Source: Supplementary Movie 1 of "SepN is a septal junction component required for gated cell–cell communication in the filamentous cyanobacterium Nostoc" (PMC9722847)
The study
Nostoc sp. PCC 7120 grows as chains of cells joined by septal junctions, protein tubes that cross the wall between neighbouring cells and let molecules pass. The authors study components of these junctions and ask how altering the junctions affects filaments under environmental stress.

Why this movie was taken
It shows the wild type; companion movies show two mutants lacking proteins linked to the junctions. Cultures were exposed to UV-C light for 5 min, spotted on a BG11 agar plate, cut out and filmed with a 40x objective. Single panel: brightfield (grey) merged with fluorescence (red). Red is the natural autofluorescence of the photosynthetic pigments, with no added dye; living cells show it, and the authors use its loss to trace cell lysis. One image per minute for 5 h; the printed clock gives time after UV treatment, from 11 to 311 min. Scale bar 10 µm.

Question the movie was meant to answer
What happens to the individual cells of wild-type filaments over the hours after UV exposure, when, and how are any changes distributed along the filament?

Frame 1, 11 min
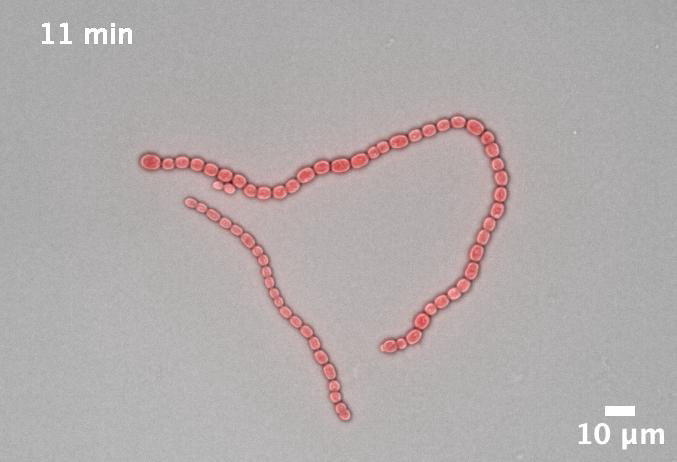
Each Nostoc filament is a chain of vegetative cells that stay attached after division. Every cell has its own cytoplasmic membrane, while in Nostoc the outer membrane is known to run continuously around the whole chain. Septal junctions cross the peptidoglycan between neighbours and let small molecules such as sugars and regulators diffuse from cell to cell. Earlier work shows that these junctions can close under stress, so a filament can behave as a shared compartment or as isolated units. UV-C tests this arrangement: it chiefly damages DNA by forming pyrimidine dimers, and also harms photosystems. The question is whether cells then die singly, in neighbouring groups or all together.

Eleven minutes after UV, the cells still look structurally intact. One long filament, a shorter one with narrower cells and a two-cell fragment all retain pigment autofluorescence, with no ghost cells or gaps in the chains. Intact appearance does not mean undamaged, since DNA lesions are invisible here. Cells vary in length, and short adjacent pairs are probably recent sisters, as expected from unsynchronised division. I see no obvious pigment-poor heterocysts, consistent with BG11 supplying nitrate. Cells also differ modestly in pigment signal, which gives a baseline for later loss.

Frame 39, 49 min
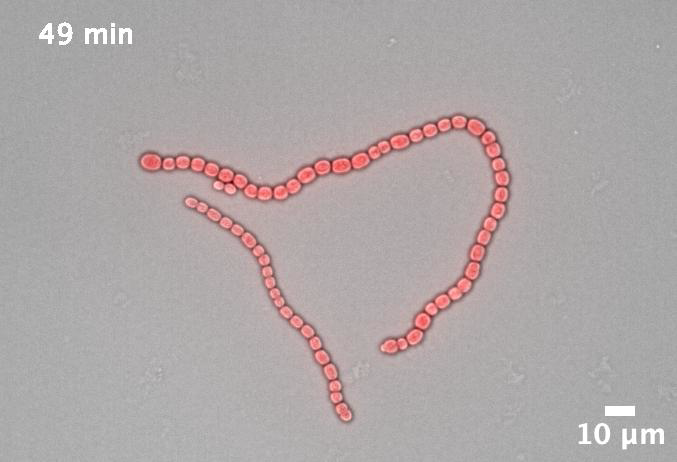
The filaments hold together through the first 49 minutes: no cell has lysed, lost its pigment signal or detached from its neighbours, in either filament or in the two-cell fragment. The UV dose therefore did not rupture envelopes outright. If these cells are going to die, death must follow from slower processes, probably failed DNA repair, blocked transcription and replication or accumulating oxidative damage, none of which shows here. I also see no clear growth or completed division, but with a doubling time typically of many hours, that cannot be read as a UV-induced arrest.

The pigment signal climbs steadily in every cell, by about 14% on average between 11 and 49 minutes (roughly 6–21% from cell to cell in those still pigmented later). The agar texture does not sharpen over the same period, so a focus shift alone does not explain it. Damaged photosystems or uncoupled phycobilisomes could raise fluorescence by leaving absorbed energy unused, but a drifting excitation lamp would lift all cells together in the same way, and there is no unirradiated filament to separate the two. Cell-to-cell differences persist, with no group of neighbours singled out yet.

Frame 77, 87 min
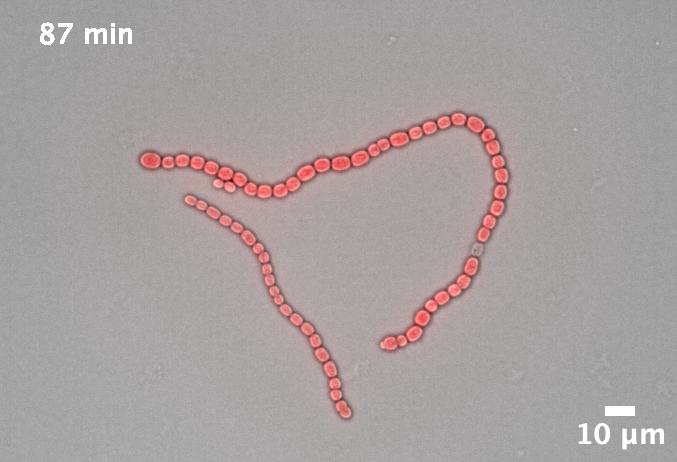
The first cell has died, alone: one vegetative cell inside the long filament, about ten cells from its nearer end, lysed between 71 and 74 minutes. It looked as well pigmented as its neighbours beforehand, then lost about 60% of its autofluorescence within three minutes. The rest faded more slowly over the following ten minutes or so, leaving a pale, granular, slightly narrower ghost. So abrupt a first loss, confined to one cell, fits envelope failure, with cell contents escaping and turgor collapsing, better than bleaching or gradual pigment breakdown. The slower remainder may be pigment still held on the thylakoid membranes. The delay after UV suggests damage that took time to become lethal, although the trigger is not visible.

Both adjacent cells keep their shape and pigment through 87 minutes, at least 13 minutes after the lysis, and the ghost's remaining wall still bridges them. The neighbours therefore did not drain through the shared septa. Septal junctions closing as the dying cell lost membrane potential could explain this. So could junctions that were shut already: in nitrate-grown Nostoc about 58% of tested vegetative cells exchanged no dye even without UV (PMC7845620). Gating is not visible here, and intact neighbours do not exclude leakage of small molecules. All other cells, including the short filament and the two-cell fragment, remain intact.

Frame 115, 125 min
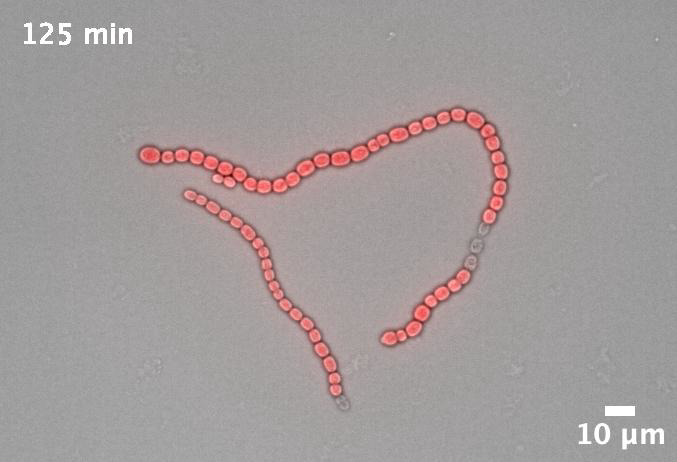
Death in the long filament has become a cluster: both neighbours of the first ghost have lysed, one on each side. The neighbour farther from the filament's near end lost its pigment signal between 87 and 93 minutes, the other only between 119 and 125. Three adjacent deaths among some forty cells suggest that a lysing cell endangers its neighbours, so the neighbours' survival at 87 minutes was a delay rather than lasting protection.

The unequal delays, roughly 13–25 and 45–57 minutes after the first death, and the abrupt losses argue against simple drainage through open septa. Junctions may have closed incompletely, letting ions or metabolites leak until each neighbour failed, or the shared wall may have weakened; shared sensitivity among related cells remains possible.

The short filament's end cell lysed separately, between 112 and 119 minutes, so death can also start independently. Its neighbour is still pigmented, as are all other cells, and the ghosts still bridge the long chain.

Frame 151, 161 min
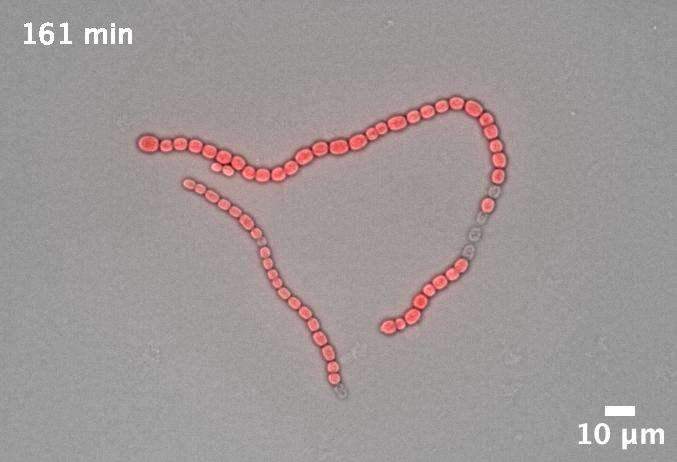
Death does not advance cell by cell along the filament. In the long chain, a cell lysed between 125 and 131 minutes, one position beyond the three-ghost cluster, and the living cell between them was skipped. That cell has bordered one ghost for about 70 minutes and ghosts on both sides for at least 30, yet it keeps its shape and pigment.

A neighbour's lysis is therefore not rapidly lethal, which weakens my earlier suggestion that a dying cell endangers those beside it. Closed septal junctions probably help to isolate the survivor, though its intact membrane and wall are all the frames show. Four deaths within five positions could still reflect shared damage or sensitivity, or a factor passed through the survivor without killing it.

The short filament lost a second, interior cell between 155 and 161 minutes, twelve living cells from its end ghost. Both its neighbours remain pigmented, so this looks like an independent death. All ghosts still hold their chains together.

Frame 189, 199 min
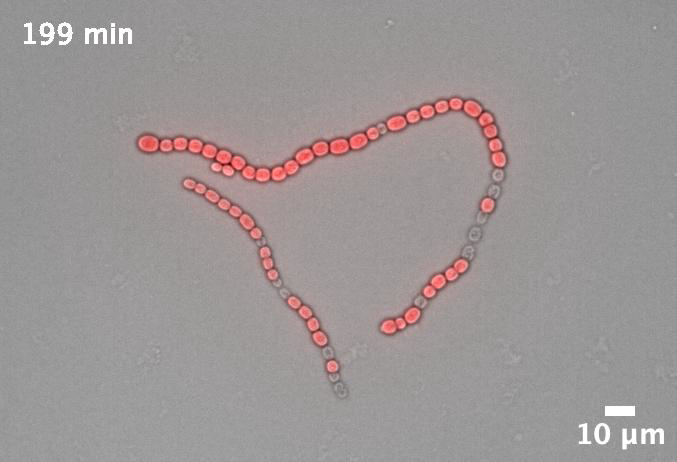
Death is accelerating: seven cells lysed in these 38 minutes, against six in the whole period before. They died at different times, as expected if UV damage reaches a lethal point cell by cell. The long filament lost its fourth cell from the near end (167–174 min), then a cell bordering the old cluster (190–196) and one of a short, probably sister, pair far away (193–199). The short filament lost four, leaving another living cell between two ghosts.

Four of the seven had only pigmented neighbours when they lysed, so contact with a ghost is not required. Two others had bordered ghosts for about an hour or more, and one for less than 20 minutes. Added risk beside ghosts remains possible, but the long filament's doubly flanked cell still survives, consistent with closed junctions isolating it.

Some cells of the short filament announce their death. One brightened by about 15% over the four or five minutes before it collapsed near 176 minutes, a second did the same before 190 and a third rose slightly before 182, more than undying cells fluctuate. Uncoupled pigments could do this just before the membrane fails, although a change in how the swelling or depolarising cell refracts light could add to it. The long filament's fourth cell gave no such warning; it had been unusually bright from the start. Both chains remain connected.

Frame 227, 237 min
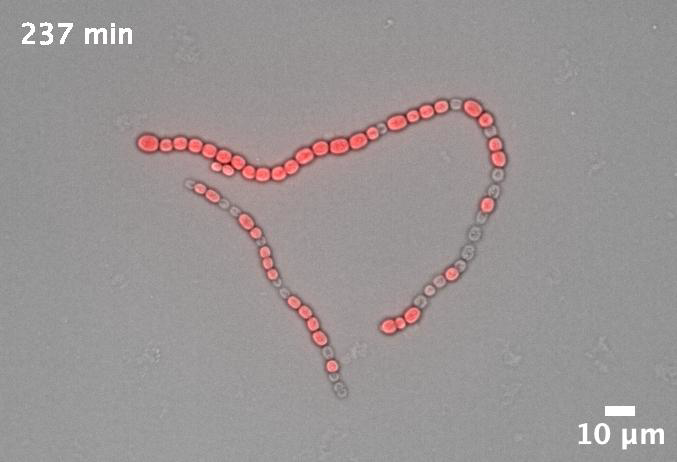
Single-cell lysis continues at about the same pace: eight more cells died in these 38 minutes, against seven before, raising the total to 21. In the long filament, the cell at the bend (199–205 min) and another a few cells on (212–218) lysed between pigmented neighbours, as did one nearer the near end (224–231). Another failed at about 218 after bordering a ghost for some 95 minutes. A fifth had bordered a ghost since about 169; once its other neighbour lysed near 228 it followed within seven minutes and is only faintly pigmented at 237, so a local effect remains possible. Its partial signal suggests that pigment escapes or loses fluorescence over minutes rather than in one burst.

The short filament lost its other end cell and two adjacent interior cells. Those two failed about seven minutes apart, and each brightened by more than 10% in the minutes before collapse, as some earlier victims there did.

Being flanked by ghosts on both sides thus has two outcomes so far. The fifth cell died quickly, while the long filament's first doubly flanked cell still survives after about 109 minutes, the strongest evidence here that a living cell can stay sealed off, probably by closed junctions. The far half of that filament remains almost wholly alive, so cells probably differ in UV damage or repair. Both chains still hold together.

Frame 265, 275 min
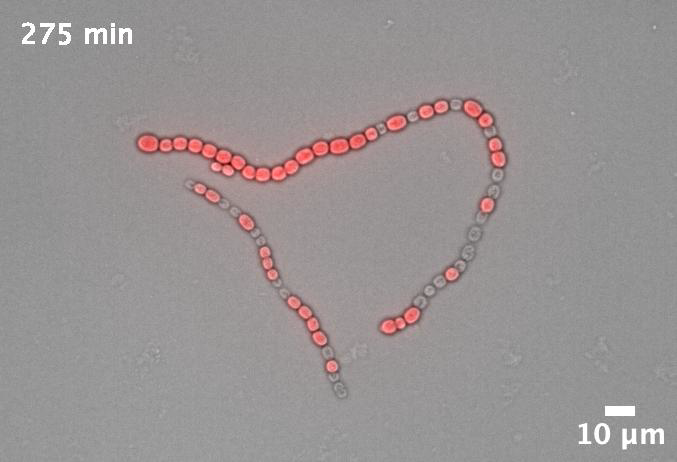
Lysis has slowed sharply, with only two new deaths in these 38 minutes against eight before, about 23 in all. The most heavily damaged cells may already be gone while the remainder repair or tolerate their lesions, though with counts this small it could be a chance lull.

In the long filament, a small cell just before the bend lysed between two pigmented neighbours. It was faint at 250 minutes and a ghost by 256. The cell left faint at 237 had completed its loss by 243. Both support pigment loss over several minutes once an envelope fails. In the short filament, a cell beside an older ghost lysed between 262 and 269.

Each death left another living cell between two ghosts. The original doubly flanked cell has now survived about 145 minutes there, and other isolated cells also persist. This fits sealed septa, probably closed junctions, although gating remains unseen. The long filament's far half and the two-cell fragment stay alive, and dead walls still hold both chains together.

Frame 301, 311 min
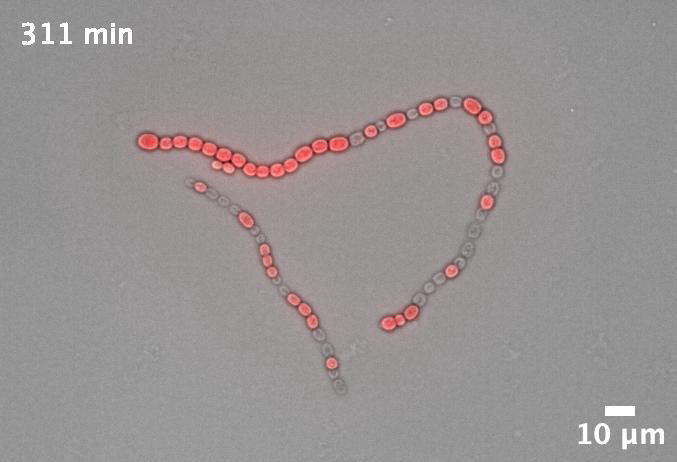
The slower death rate has held: three cells lysed in these 36 minutes, bringing the total to about 26, so the earlier drop looks less like a chance lull. In the long filament, a large cell bordering the pigmented far stretch faded unusually gradually despite two living neighbours: it began to pale around 282 minutes, was half empty by about 290 and still losing signal at 299, as if its envelope leaked rather than burst. The short filament lost two cells faster, at 293–299 and 299–305, each beside an older ghost and a living cell.

The surviving cells have not grown: the 14 pigmented cells at the long filament's far end span the same length as at 11 minutes, and no cell has completed a division. Survival here may mean arrest with an intact envelope; repair or tolerance is plausible but unseen.

The first doubly flanked survivor has now lasted about 180 minutes, and two of the new deaths leave further living cells isolated. Over five hours, wild-type cells thus die singly and asynchronously after a delay of about an hour, without a travelling wave. Eleven of the 26 had a ghost beside them when they lysed, about what random placement within each chain gives. Ghosts make up 14 of 41 cells in the long chain and 12 of 21 in the short one. This fits uneven damage or repair plus sealing of individual cells, probably by closed junctions; only comparison with the mutants could test that. Dead walls still connect both chains.

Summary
A Nostoc filament is a chain of cells, each with its own cytoplasmic membrane, linked through shared septa by junctions that earlier work shows can close under stress. UV-C chiefly damages DNA, so death can come well after exposure. All cells in both chains stayed intact until the first lysis at 71–74 min, in the long filament's interior. By 125 min both neighbours had lysed, but later deaths skipped living cells and arose at separate sites. Lysis peaked at about 161–237 min (15 of 26 deaths), then slowed to five in the last 74 min. Most dying cells lost about half their pigment signal within two or three minutes and much of the rest over the next ten or so, suggesting envelope failure; one large cell faded more gradually. Each left a ghost whose wall still held the chain together. At 311 min, 14 of 41 cells in the long filament and 12 of 21 in the short one were ghosts. Survivors neither divided nor measurably elongated. Seven single living cells sat between ghosts, one for about 180 min, whereas one other cell died within minutes of being flanked on both sides. Closed junctions probably help to seal such survivors, but gating was never visible, and in nitrate-grown cells many may be closed before any stress (PMC7845620).

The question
Wild-type cells lyse individually and asynchronously from about 70 min, and more than half remain pigmented at 311 min. The dead are scattered: the 161 min frame shows a skipped living cell, and the 237 and 311 min frames show single ghosts and short runs interleaved with survivors. Eleven of 26 cells lysed next to a ghost, about what random placement within each chain predicts (9–11), so no spread from cell to cell is detectable, although a modest added risk cannot be excluded. The distribution is not even, since 14 consecutive cells at the long filament's far end survive. The movie answers what happened, when and where clearly for these two filaments. It answers only partly for wild type generally. By itself it does not show whether junctions cause the pattern; in the companion movies filaments lacking FraD or SepN lose long contiguous runs instead, about 20 cells in one ΔfraD stretch, which supports a role for intact junctions in keeping death local.

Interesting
Survival is regional. The far 14 cells all live while 14 of the other 27 died; random placement of the long filament's deaths gives so long a surviving run only about 1% of the time. This could reflect shared lineage, repair state or local UV shading. I picked the pattern out afterwards in one filament, so tests across many filaments, with staining for pyrimidine dimers, are needed.

Ghost walls persist for hours, the oldest for nearly four, keeping the chains connected. Membranes may therefore fail without wholesale wall digestion, which makes extensive wall breakdown by a UV-induced prophage or autolysin less likely. I am confident of the persistence, less so of the cause. Membrane-integrity dyes, labelled peptidoglycan and prophage transcript measurements would help.

Some cells brighten just before they die. Ten of 26, eight of them in the short filament, rose by roughly 7–17% in the few minutes before collapse, more than survivors fluctuate. Uncoupled phycobilisomes could do this, or a change in the cell's refraction. Overall brightness in survivors also climbed by about 20% in the first 80 minutes, without any sharpening of the agar texture, but lamp drift is not excluded. Single-cell emission spectra with unirradiated controls could test whether a late rise predicts lysis.

